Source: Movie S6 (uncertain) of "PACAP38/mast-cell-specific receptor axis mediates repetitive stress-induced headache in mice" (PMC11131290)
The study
The authors use repeated restraint stress, or injection of the neuropeptide PACAP38 into the dura mater, as headache models in male mice. They ask whether the mast-cell receptor MrgprB2 is involved, comparing wild-type with MrgprB2 knock-out (KO) mice.

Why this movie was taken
It belongs to a set imaging the intact, surgically exposed trigeminal ganglion of anaesthetised live mice. Almost all primary sensory neurons express Pirt-GCaMP3 (green, brighter when calcium rises). If S6, it shows a KO mouse about 3 h after dural PACAP38, with no external stimulus; S12 would be a stressed KO mouse given capsaicin, and S13 a vehicle-injected wild-type mouse touched with a 0.4 g von Frey filament. Single panel, 5× objective; the methods give about 4.5 to 8.79 s per frame. No clock or scale bar is visible in the supplied frames.

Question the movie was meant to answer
Which ganglion neurons, if any, change their calcium signal during the recording, how many, and where?

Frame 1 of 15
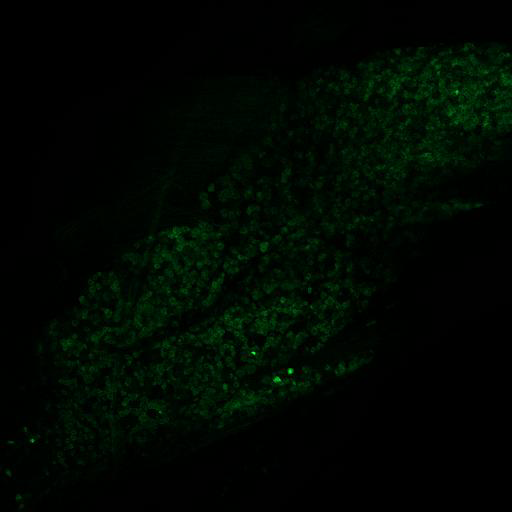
The trigeminal ganglion holds the cell bodies of the sensory neurons serving the face and the dura, packed in clusters between bundles of their own axons. Each neuron sends one branch to the periphery and one to the brainstem. Spikes passing the junction can invade the soma, open voltage-gated calcium channels and brighten Pirt-GCaMP3, so somatic signal is an indirect report of firing. Dural mast cells are not visible here. The idea under test is that PACAP38 or stress acts through their MrgprB2, releasing mediators that excite or sensitise these afferents; which genotype and treatment this recording shows is uncertain.

At the start most of the ganglion looks quiet. Hundreds of somata carry only dim, fairly even GCaMP3 signal, many as rings, probably because the sensor is largely excluded from the nucleus. Darker lanes between clusters are probably fibre tracts or vessels. Three strongly bright spots, probably somata, lie close together near one long margin, with a few weaker ones at the tapered end; the enlarged opposite end has only one small bright point. These cells may be firing spontaneously, but high resting calcium, injury or strong sensor expression would look the same in one frame. Only a rise or fall over time can separate these.

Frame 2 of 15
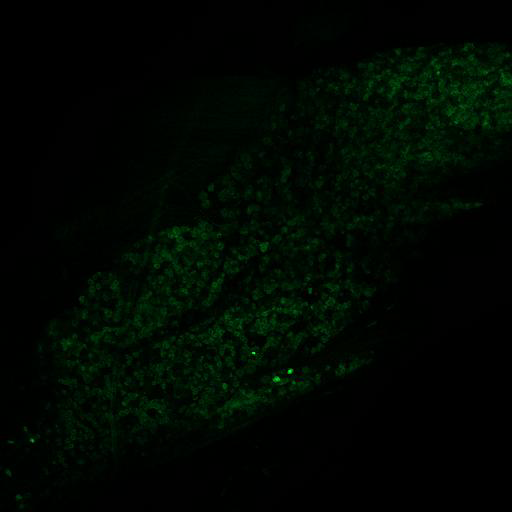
Almost all the neurons stay at their resting calcium level, with no wave or recruitment of neighbouring cells. What changes is confined to small single units that were bright at the start and are now recovering. In the enlarged end of the ganglion, the single small bright point has sunk into the surrounding GCaMP3 signal, losing nearly all of its extra brightness in one interval while its immediate neighbours change by only about 2%. A focus shift of the whole region therefore explains it poorly, although the region as a whole is about 5% dimmer. If it is a neuron, it has probably stopped firing, letting pumps and exchangers clear its calcium; the point is smaller than most somata, so slight local movement or noise is not excluded.

A second, fainter point, beside a dark gap between somata on the tapered half, is also fading but has kept about half of its extra signal. Such partial recovery suits slower clearance, or a burst that ended later.

The three bright spots near the long margin stay lit, as do the weaker ones at the tapered end. That argues against each being one brief transient caught by chance. Sustained firing remains possible, but so do chronically high calcium in damaged cells and strong sensor expression. So far, no neuron has clearly switched on.

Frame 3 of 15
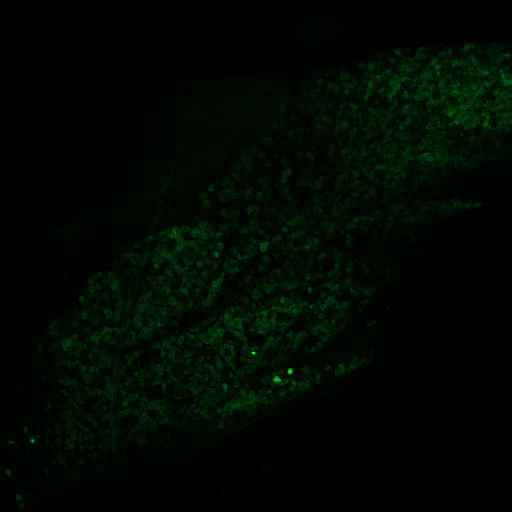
One neuron may have switched on. In the cluster beside the long dark lane, on the opposite side of the ganglion from the bright trio, a single small soma now stands out where only dim GCaMP3 signal was visible before. Its neighbours stay at rest, so this looks like one cell's own calcium rise, probably a short burst of spikes opening its voltage-gated channels, and not a mediator spreading through the cluster. The rise is modest and seen in only one frame, so it stays a candidate until it persists, decays or recurs. In the same cluster, a ring-shaped soma that stood out slightly before has dimmed, a change small enough to be flicker.

The bright trio persists with little change; the two nearest the margin look marginally stronger, but not convincingly. Their steadiness fits sustained high calcium or strong sensor expression better than discrete bursts. The rest of the ganglion shows no broad recruitment.

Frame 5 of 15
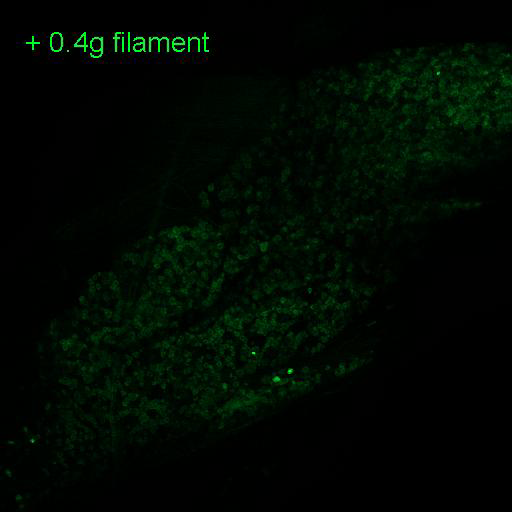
One small unit in the enlarged end of the ganglion raises its calcium signal as touch begins, and it is the only clear rise anywhere. The "+ 0.4g filament" label makes the no-stimulus S6 and capsaicin S12 readings unlikely and fits S13, a vehicle-treated wild-type mouse. A filament pressed on the skin, probably of the face, bends endings that open mechanosensitive channels, mainly Piezo2 in other work, and spikes then travel past the soma.

The point brightens about 1.7-fold over its level in the earlier frames, while the somata around it stay at rest. It lies several soma diameters from the enlarged-end point that shone in frame 1, so it is a different unit and not a return of that one. Its timing suits a touched afferent, but it was already slightly brighter in frame 2, before touch, so spontaneous firing that happens to coincide is equally possible after one frame.

The candidate soma beside the dark lane has returned to its neighbours' level, fitting a brief transient before touch. The bright trio holds steady and shows no sign of responding. So few units firing would suit an unsensitised ganglion, though anaesthesia also lowers sensory-neuron activity, as shown in dorsal root ganglia (PMC6625980).

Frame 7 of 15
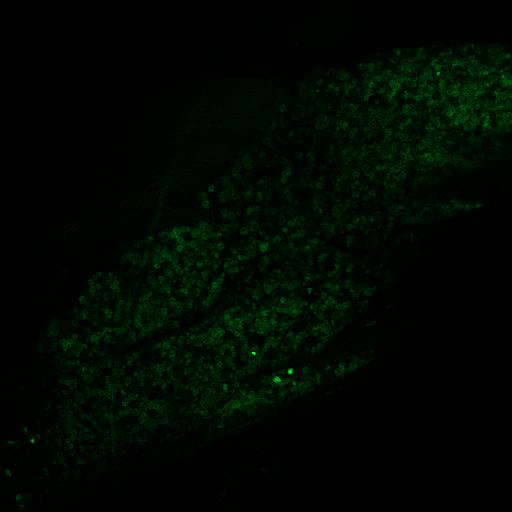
Touch ends with at most one neuron responding, the small unit in the enlarged end, and its response is not sustained. The filament label spans two frames, roughly 9 to 18 s at the stated rates, and is now gone. The unit falls back to its earlier level in the second labelled frame and brightens again, less strongly, about 1.4-fold, in the first frame after the label disappears. A rapidly adapting afferent that fires mainly when the filament lands and lifts would give this pattern; so would a neuron bursting spontaneously every second frame. Two peaks cannot separate these, and the exact moments of contact and release within the frames are unknown.

The enlarged end as a whole brightens by about 5%, but the rest of the ganglion does not follow, and the unit's own rise is much larger than this. A regional focus change could explain the shared part, not the point itself.

The bright trio stays lit before, during and after touch, so its calcium or sensor level is not set by the filament. In other work GCaMP3 readily reported brush-evoked activity in dorsal root ganglion neurons in vivo (PMC5106201), so a strong response should have shown here. Short bursts could still fall between these slow frames, so silence does not prove that no other afferent fired.

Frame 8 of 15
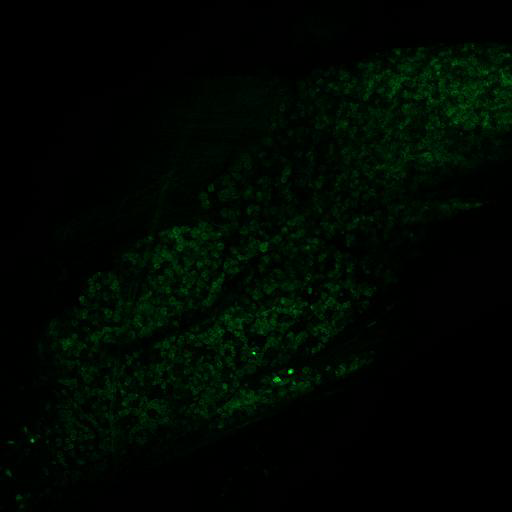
The ganglion stays at rest after the filament has gone: no neuron clearly switches on, and none shows a calcium rise that would suggest firing outlasting the touch. The small unit in the enlarged end has returned to its earlier level within one interval, about 4.5 to 9 s. That is what a single short burst at filament release would do, but a spontaneous burst would clear its calcium just as fast, so this fading neither strengthens nor weakens the link to touch.

The slight shared brightening of the enlarged end has reversed, by about 5%. Hundreds of neurons are unlikely to lower their calcium in step without a preceding response, so this part supports a small focus change in that region.

The bright trio remains lit, still fitting persistently high calcium or sensor level. The lack of after-activity is compatible with unsensitised afferents, though brief, sparse spiking could still go undetected.

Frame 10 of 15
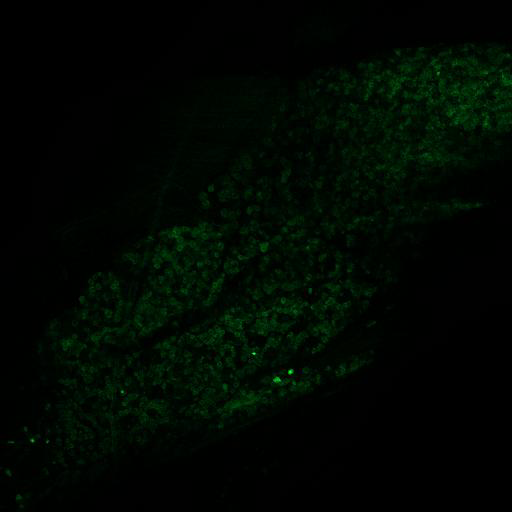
Single neurons are now firing without touch, while most stay at resting calcium. The small unit in the enlarged end brightens again, to its highest level so far, about 1.8-fold, and then largely fades by the next frame. With no filament labelled, this recurrence makes a spontaneously bursting neuron more plausible than a touched afferent, although a touch-driven start to the bursting remains possible. Its neighbours do not brighten with it, so a focus change explains it poorly.

Two more units light up toward the tapered end, well away from the bright trio. One, among dim somata, stands out abruptly at about 2.3 times its resting signal. The other, at the tapered tip beside a steadily bright spot, has climbed over the last frames to more than twice its earlier level while that spot stayed constant, so movement does not explain it. The abrupt rise suits a short spike burst; the gradual one suits repeated firing that adds calcium faster than pumps clear it.

These two are brightest in the same frame, but they lie many soma diameters apart with quiet cells between, which argues against a signal spreading from cell to cell. A shared unseen input or chance could align them. The bright trio remains steadily lit.

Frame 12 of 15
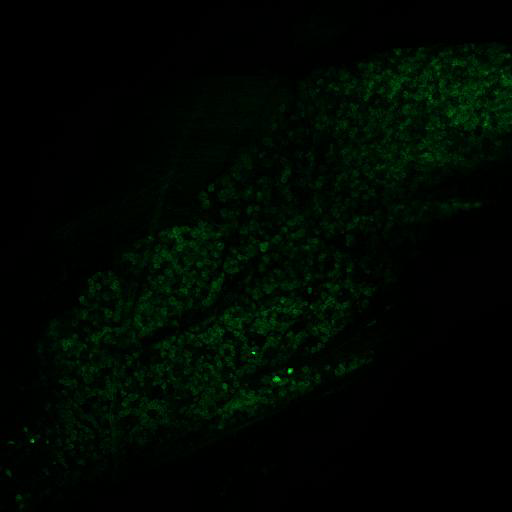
The two neurons that lit up toward the tapered end are returning to rest together. The one among dim somata keeps roughly half of its rise for one frame and is close to its resting level by the next, about 9 to 18 s after it stood out. The one at the tapered tip falls more slowly and is still above its starting level. Graded falls over successive frames fit bursts of spikes followed by pumps and exchangers clearing calcium, and make single-frame noise unlikely. Movement is a poor explanation, because the surrounding cells and the bright spot beside the tip neuron keep their level; the slower fall may mean continued firing.

In the enlarged end, the unit that had flashed repeatedly is now quiet. A different, ring-like soma a few cell diameters away brightens about 1.5-fold as it fades from notice, and may be another spontaneous transient. The whole enlarged end brightens by about 6% in the same frame, so a focus change may contribute to this weaker rise.

The bright trio stays lit, so sustained calcium or strong sensor level remains likeliest. Activity after touch is therefore sparse, brief and mostly unsynchronised, probably spontaneous, with no sign of spread to neighbouring neurons.

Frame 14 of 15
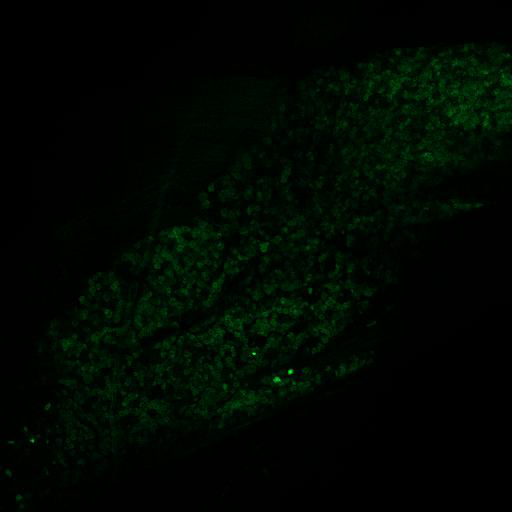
One neuron fires without touch, giving the strongest calcium transient so far. In the cluster beside the long dark lane, a soma brightens nearly threefold in one frame and is back at its resting level by the next. Its bright rim and slightly darker centre fit cytoplasmic GCaMP3 around a nucleus, and its neighbours stay dim, so focus change or noise explains it poorly. It sits exactly where the early candidate brightened in frame 3, so this is the same neuron firing a second time, about 45 to 88 s later. Probably a short spike burst let calcium in each time, and pumps and exchangers cleared most of it within one sampling interval, about 4.5 to 9 s. Such responses can fall almost entirely between frames.

The transient comes roughly 30 to 60 s after the filament label disappears, and the first one preceded touch, so spontaneous firing is likelier than a touch response.

A soma at the edge of the ganglion near the tapered end now stands out at almost three times its usual signal. It was faintly brighter in frames 5 and 10 too, so it may be another intermittently active neuron. The bright trio stays lit, and no activity spreads.

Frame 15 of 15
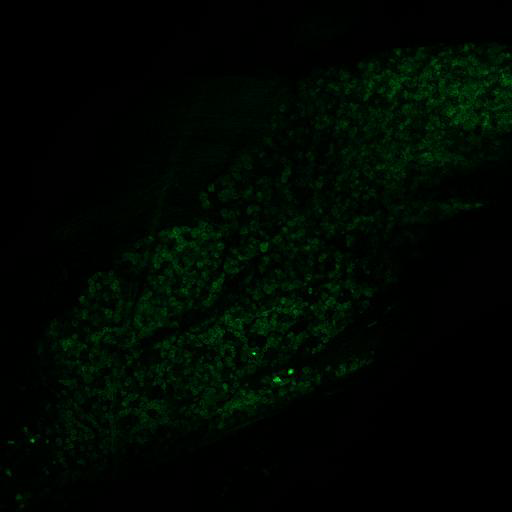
The ganglion ends the recording almost entirely at rest. The soma at the edge near the tapered end is back at its usual calcium level one frame after it stood out. A short spontaneous burst whose calcium was cleared within one sampling interval fits this; noise is unlikely for a whole soma that nearly tripled its signal while the tissue around it stayed constant. The neuron at the tapered tip has not fully settled: its signal stays above the level it had before it first lit up, and rises slightly again, so it may still be firing weakly. No other neuron switches on. The trio itself stays lit to the end, still suggesting persistently high calcium or sensor level.

Across the movie, one soma beside the dark lane gave the clearest transients, one before and a larger one after touch. A few scattered units in the enlarged and tapered ends also came and went. Only one small unit in the enlarged end changed with the filament's start and finish, and it fired again, more strongly, without it. This would suit unsensitised afferents with sparse spontaneous activity, although bursts falling between frames could be missed.

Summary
Trigeminal neurons carry facial and dural signals to the brainstem. Spikes that invade the soma admit calcium and brighten Pirt-GCaMP3. In this movie the ganglion stayed almost entirely at rest for roughly 1 to 2 minutes, if each frame is one acquisition, with sparse transients in single cells.

Before touch, two small points bright at the start faded, and one soma beside the dark lane brightened 1.7-fold in frame 3 (about 9 to 18 s). During the 0.4 g filament label (frames 5 and 6, about 18 to 44 s) only one small unit in the enlarged end clearly rose. It brightened in the first labelled frame, fell in the second, rose again just after the label ended, then most strongly in frame 9 without touch.

Two units toward the tapered end peaked together in frame 10 and decayed over the next frames. The soma beside the lane fired again, nearly threefold, in frame 13 (about 54 to 105 s), recovering within one interval, and an edge soma near the tapered end followed in frame 14. Three bright spots stayed lit throughout. Regional changes of about 5% in the enlarged end probably came from focus.

The label fits the vehicle-treated wild-type recording (S13), and the preceding file in the set carries the capsaicin label expected of S12, which supports that numbering; genotype and treatment are not shown. Sparse firing would suit unsensitised afferents.

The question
The movie answers this largely for this one recording. About eight units among hundreds changed. Five are well supported: the soma beside the dark lane (frames 3 and 13, the same cell), a recurrent unit in the enlarged end (frames 5, 7 and 9), one among dim somata toward the tapered end (frames 10 and 11), one at the tapered tip (frames 9 to 12), and one at the edge near that end (frame 14, fainter in 5 and 10). Three are weaker: a different enlarged-end point seen only in frame 1, a fading point beside a gap on the tapered half (frames 1 and 2), and an enlarged-end soma (frame 12).

There was no population response to touch. The recurrent enlarged-end unit is the only one whose bursts coincide with both the start and end of the label, but its strongest burst came later, so spontaneous firing is likelier. The bright trio did not respond. Slow sampling and anaesthesia leave missed responses possible. Three other filament recordings in the set, whose genotype and treatment are not marked in the frames, also show only a few single units rising around the label, so this movie alone says nothing about MrgprB2.

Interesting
1. The bright trio keeps its signal through touch and rest. These could be injured neurons with chronically high calcium, cells with excess sensor, or autofluorescent non-neuronal cells. I am confident of the persistence but not the cause. Spectral imaging would detect autofluorescence; relocating the cells for neuronal and ATF3 staining would test identity and injury.

2. The enlarged-end unit flashed at filament onset and just after its removal, as a rapidly adapting afferent would, then again without it. It may be touched, spontaneously bursting, or both. I am confident of the three flashes, unsure of the cause. Repeated, time-stamped contacts at a faster frame rate, with and without local block of the peripheral nerve, would separate these; the same test suits the soma beside the lane, which fired both before and after touch.

3. Neighbours of the active cells stayed dim, and the two units that peaked together were far apart. In other work, dye coupling between trigeminal neurons rose from about 2% to 13% in an itch model (PMC8909456), and adjacent neurons fired together in nerve-injured dorsal root ganglia (PMC12140901). The absence of such clusters here may mean weak coupling. Confidence is low, from few events. Paired-activation counts before and after PACAP38, with a gap-junction blocker such as carbenoxolone, would test it.

